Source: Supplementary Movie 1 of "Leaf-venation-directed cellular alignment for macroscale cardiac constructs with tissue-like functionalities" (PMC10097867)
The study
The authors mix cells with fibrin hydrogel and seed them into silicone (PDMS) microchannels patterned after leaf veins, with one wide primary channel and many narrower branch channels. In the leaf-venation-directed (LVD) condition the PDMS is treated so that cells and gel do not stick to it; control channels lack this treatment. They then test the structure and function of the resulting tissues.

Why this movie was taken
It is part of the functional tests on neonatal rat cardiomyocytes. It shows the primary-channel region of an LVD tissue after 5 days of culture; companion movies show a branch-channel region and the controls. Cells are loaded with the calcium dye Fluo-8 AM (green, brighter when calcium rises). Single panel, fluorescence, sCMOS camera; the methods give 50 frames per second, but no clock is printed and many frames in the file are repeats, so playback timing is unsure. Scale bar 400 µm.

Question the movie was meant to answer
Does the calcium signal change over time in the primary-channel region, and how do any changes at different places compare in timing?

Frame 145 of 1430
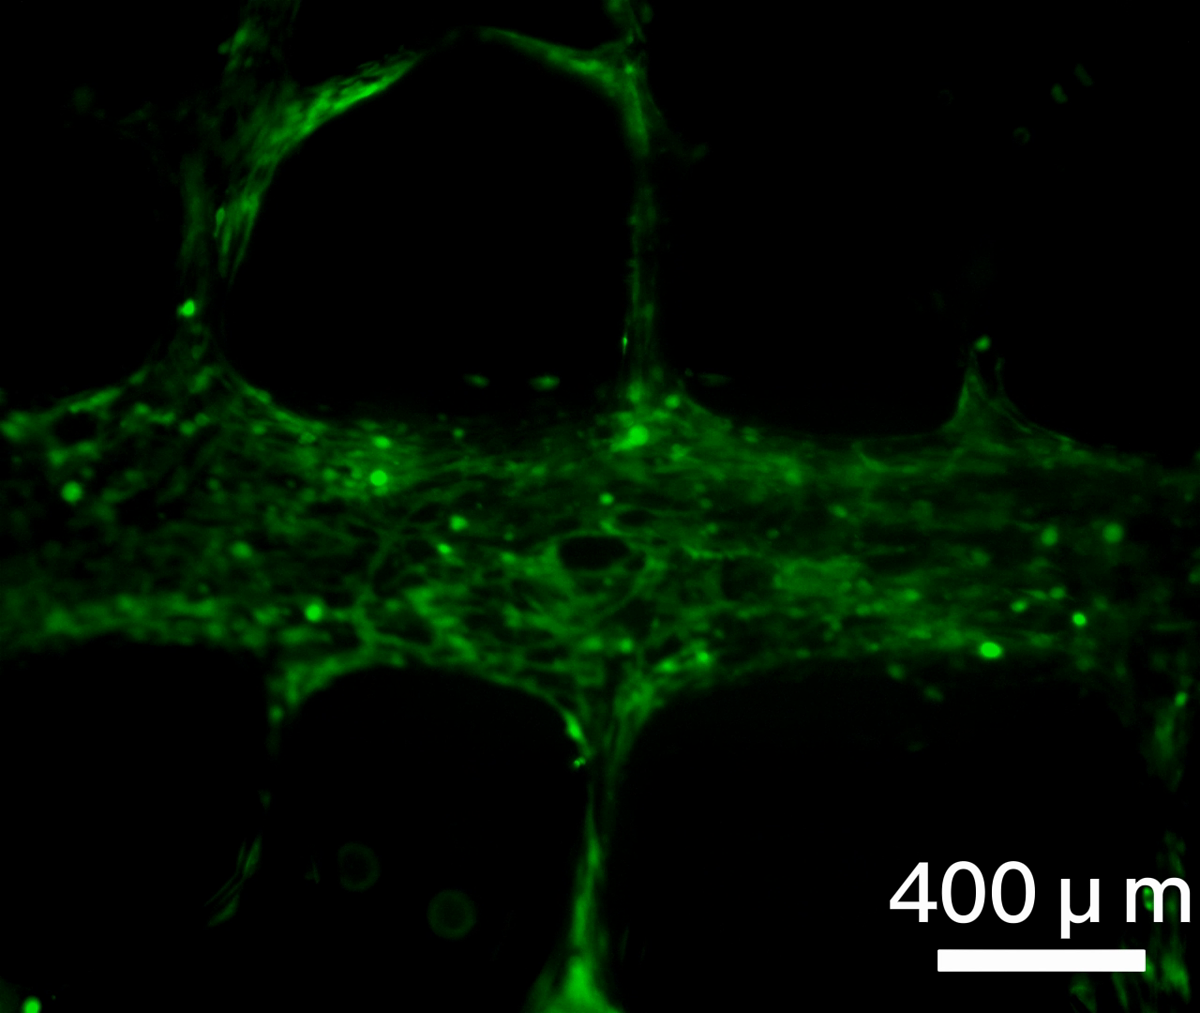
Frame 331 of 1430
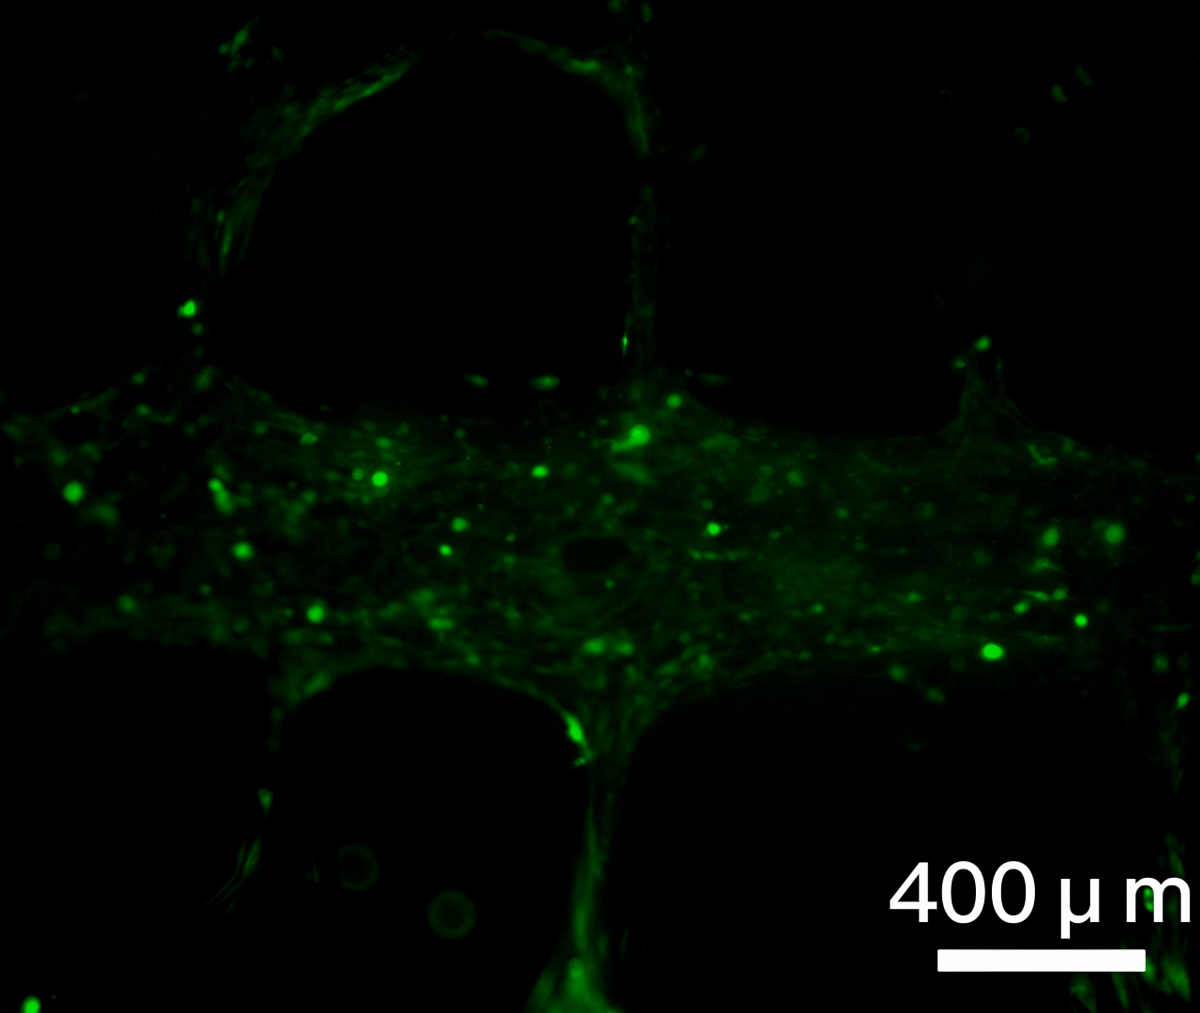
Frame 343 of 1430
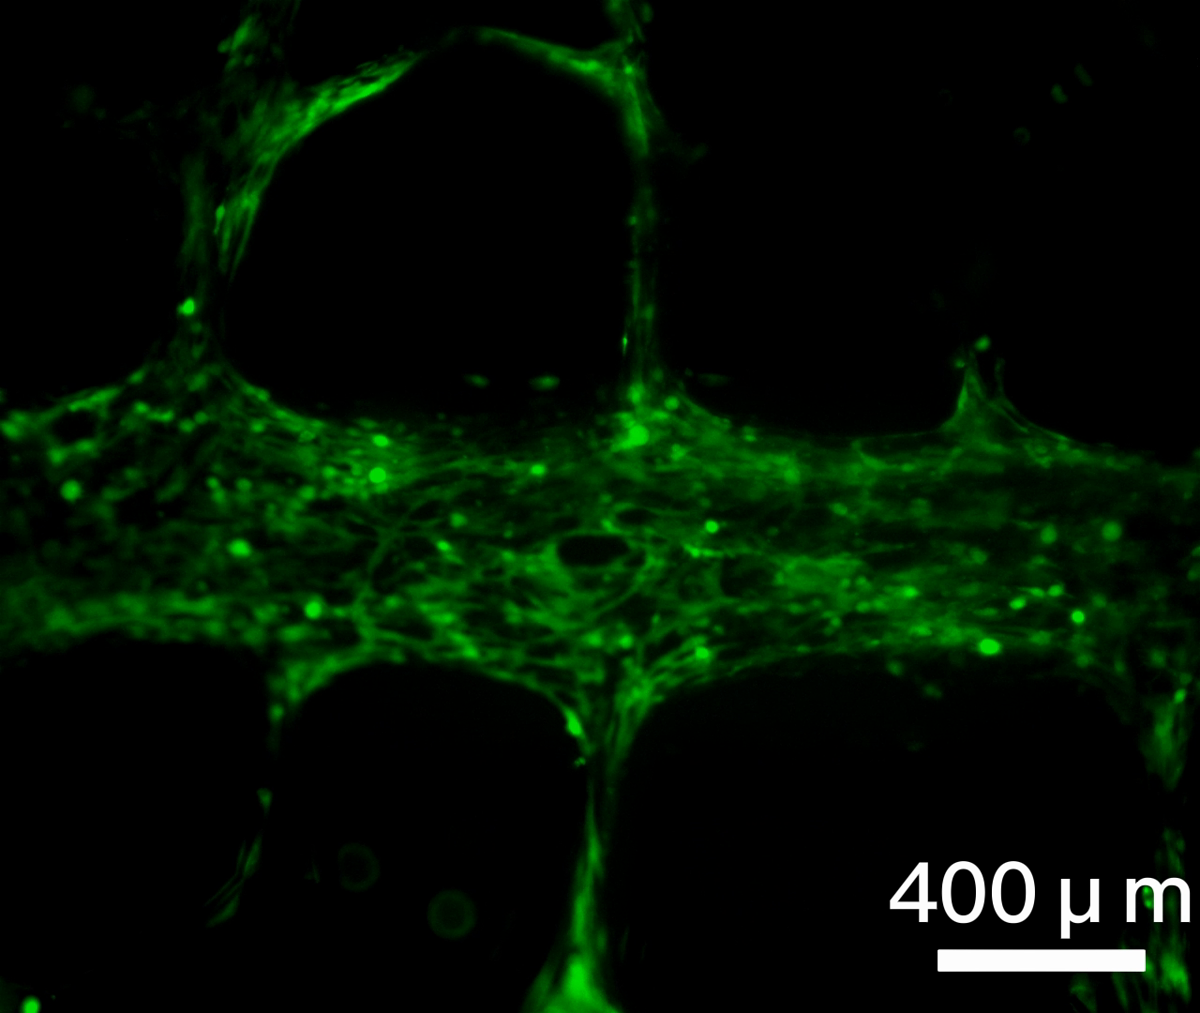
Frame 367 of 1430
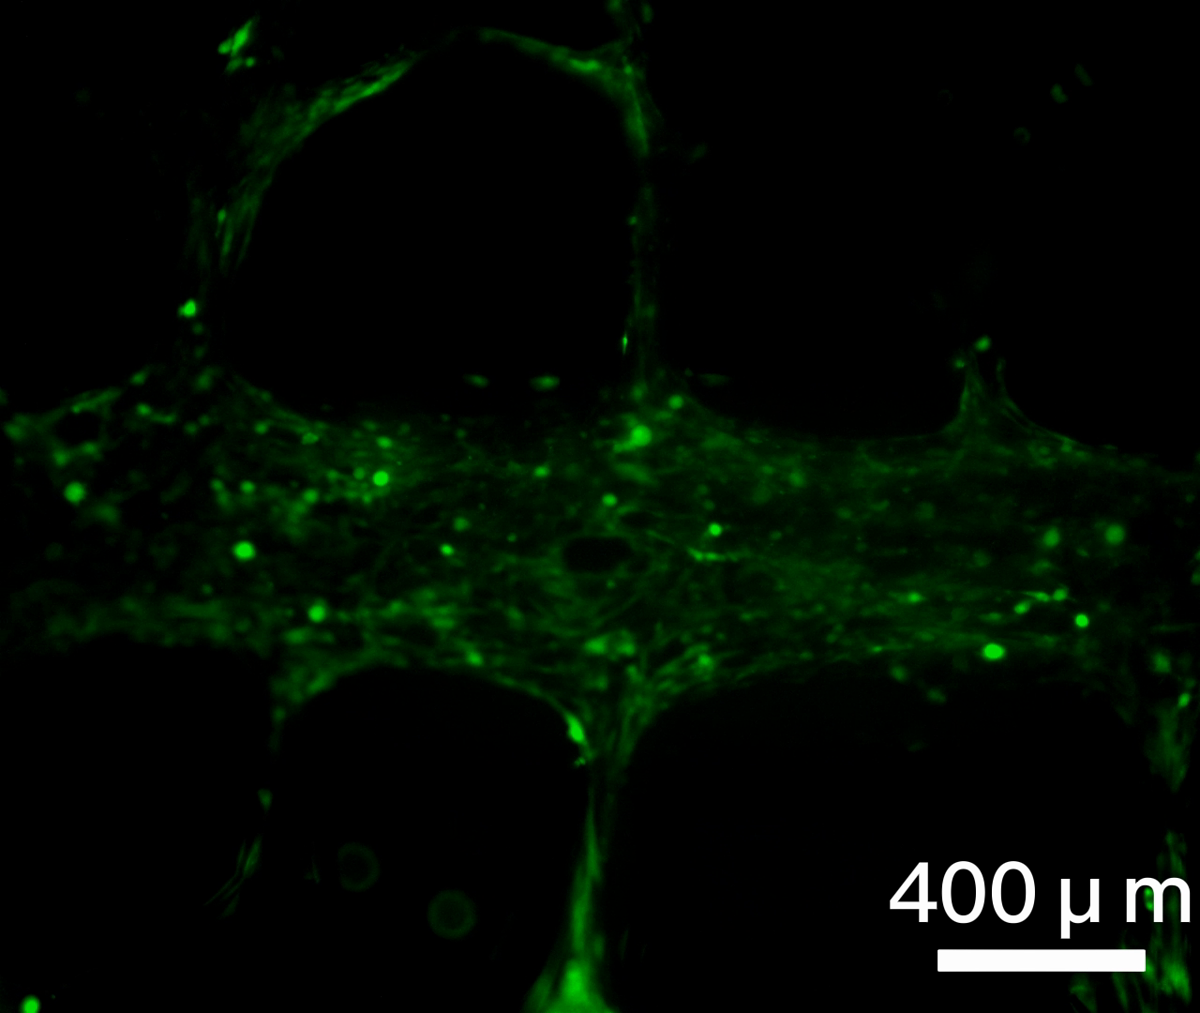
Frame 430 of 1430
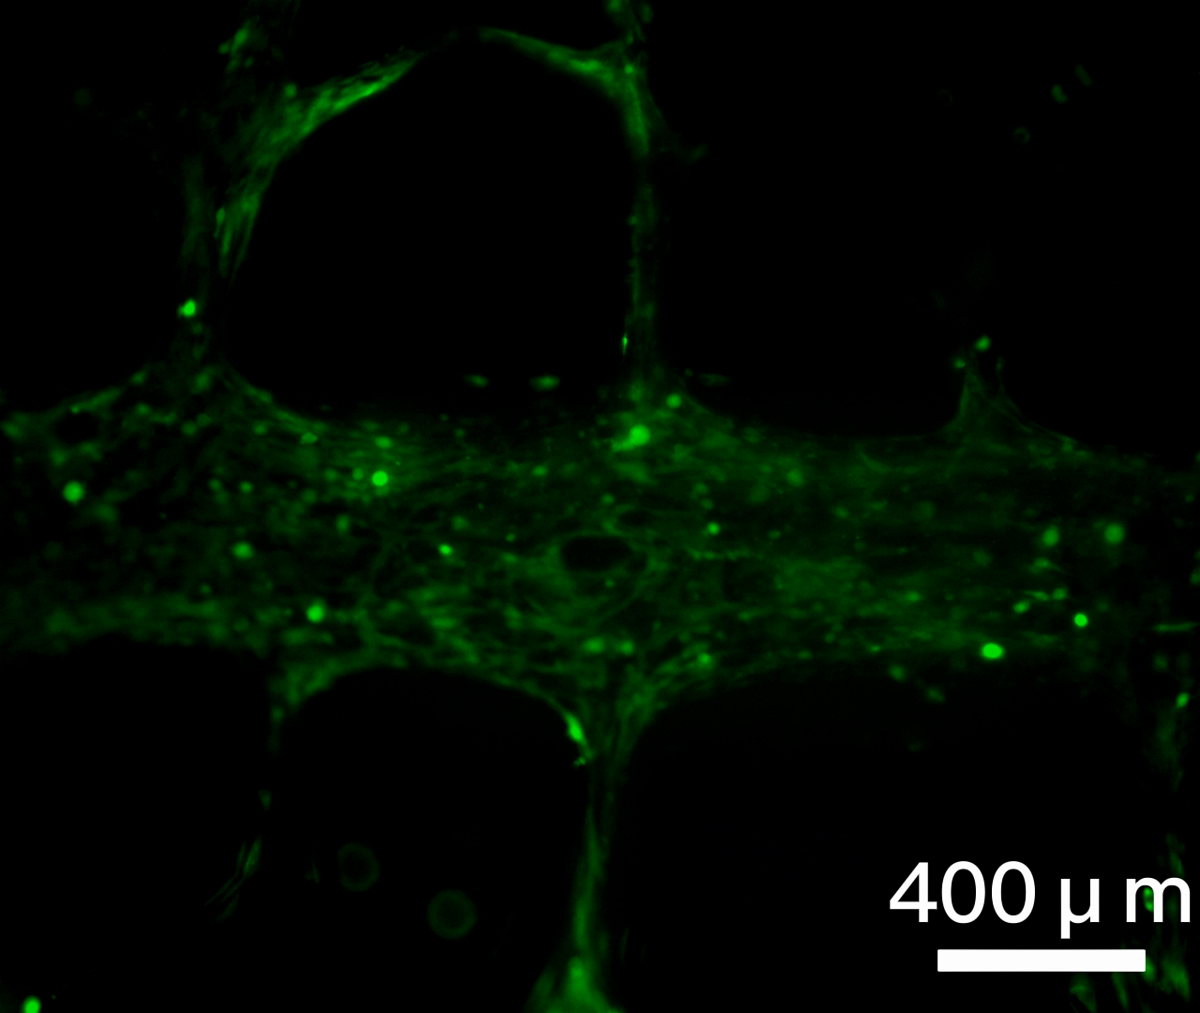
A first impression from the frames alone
Activation order switches with beat interval: a fast run of four arch-first beats between beats without the arch lead. Frames (measurements in the notes): at 217, 265, 337 and 430 the arch is furthest through its rise and the lower branch trails. At 145 the lower branch keeps pace with the strip, and at 601 it leads. The arch-first beats are also the closely spaced ones. The same regions swap order, so fixed differences in dye loading or calcium release cannot explain it. Established: cultured ventricular networks can shift their site of origin. Inference: a second focus, on or beyond the arch, captures the tissue for four beats. Sampling is coarse, because each distinct image lasts six to nine file frames and the order rests on one partly risen image per beat.

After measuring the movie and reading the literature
Four fast beats enter by a different route
In one leaf-vein-shaped sheet of beating rat heart cells, the four most closely spaced beats reach an upper branch first, while the other seven measured beats do not, so tissue described as synchronous briefly changed the route by which its beat arrived.

What could not be tested comes first: the source lies outside or at the edge of the view, no voltage was recorded, and there is one fast run in one tissue. The cause is therefore inferred.

Cultured heart-cell tissue usually beats from whichever region fires first. The authors call this tissue synchronous, and every measured region does fire on each beat. Within the upstroke, however, there is an order. The first reader claimed that it switches during a fast run, and it does. In 4 of 4 closely spaced beats the top-right of the upper arch leads the lower branch by 26-30 ms; in the 7 other beats the two are within about 4 ms. Times assume about 42 ms per image, read from the paper's own plot.

The main worry was that each rise is caught in about one image. Beats after those the reader used remove it. Beat 337 and beats 910 and 1360 catch the central strip equally risen (.46, .47, .49), yet the arch is at .86 against .56 and .58, and the lower branch at .35 against .60 and .61. Of all 330 ways to pick four beats, the best-fitting is exactly the four with the shortest intervals. Simulated tissue with one order gives no such gain. Letting the upstroke change speed, with one order, fits about 4.5 times worse than two orders.

Some measurements limit the claim. Direction within the arch clearly reverses in three of the four fast beats; the first is flat. A reversal inside the lower branch is not shown. That branch also reaches its second sample no later in fast beats, so part of its shift may be a change in upstroke shape. The left arch is early in slow beats too.

The likeliest cause is a second source at or beyond the upper branch that captures four beats. The run slows before it ends and is followed by the longest pause. Re-entry around off-screen loops remains possible, since the tissue is full of loops. The branch movie's single premature beat broadly keeps its order, and the controls are too poorly coupled to test.

The paper plots the fast run in Fig. 4c without comment, and that plot cannot show the order. Shifting sources and bursts are already described in neonatal rat monolayers on PDMS (PMC4452796) and shifting sources in murine cultures (PMC9541716). This is a well-measured new case of known behaviour, useful as a caution that "synchronous" traces can conceal a change in where the beat comes from.

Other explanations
1. Re-entry around off-screen vein loops, entering by the upper branch. For: the tissue has many closed loops (Fig. 3a) and several beats share an entry. Against: cycle length varies 305-556 ms and no circulating front is seen in the field. About 28%; this movie cannot separate it from a focus.
2. Same source, with short intervals altering conduction or calcium upstroke. For: order tracks interval in 11 of 11 beats; the lower branch's second sample is not delayed, so upstroke shape may contribute there. Against: widths-only model fits worse; the top-right arch moves from near-level to about 17 ms ahead of the strip with widths fixed or free; the beat at 430 has nearly recovered diastolic calcium (6.29 vs 6.11); the one premature beat in Movie 2 broadly keeps its order. About 6%.
3. Exposure phase, repeated frames, rolling shutter, motion. Matched exposures give opposite orders; readout offset is the same every beat; 0.0 px shift between diastolic images; pixels near saturation left out. Under 1%.
4. Fixed dye loading or fixed regional kinetics: cannot swap order in the same pixels.

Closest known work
Nearest: PMC4452796 (opened at matched passages). Calcium mapping of neonatal rat cardiomyocyte monolayers: 2.8 activation sites per 30 s on PDMS, 1.3 on glass, and occasional pauses between bursts of faster beats. Same: cell type, readout, PDMS, shifting source, bursts. Left as new: one multi-beat run in which every fast beat, and no other, has its own entry route, in a branched tissue reported as synchronous.
PMC9541716 (opened at matched passages): murine ventricular cultures; origin switched frequently; larger intervals went with larger pattern changes. Here the switch in comes with a shortened interval (against their trend) and the switch back with the longest one (with it).
PMC5877903 and PMC2803604: abstracts only; related in kind.

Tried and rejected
Withdrawn after a further test: my earlier statement that the lower branch reverses its internal order; every per-beat CI spans zero. The arch reversal is narrowed to 3 of 4 fast beats. Plane fits, pixel correlations and the a check value for beat 265 were dropped because near-zero denominators blow up. Exposure phase was tested by matched pairs, 330 splits and simulation and rejected; a widths-only model was tested and fits worse. A clean repeat in Movie 2 was sought and not found. No conduction velocity is claimed. A check failed on a script error and was replaced by a check.

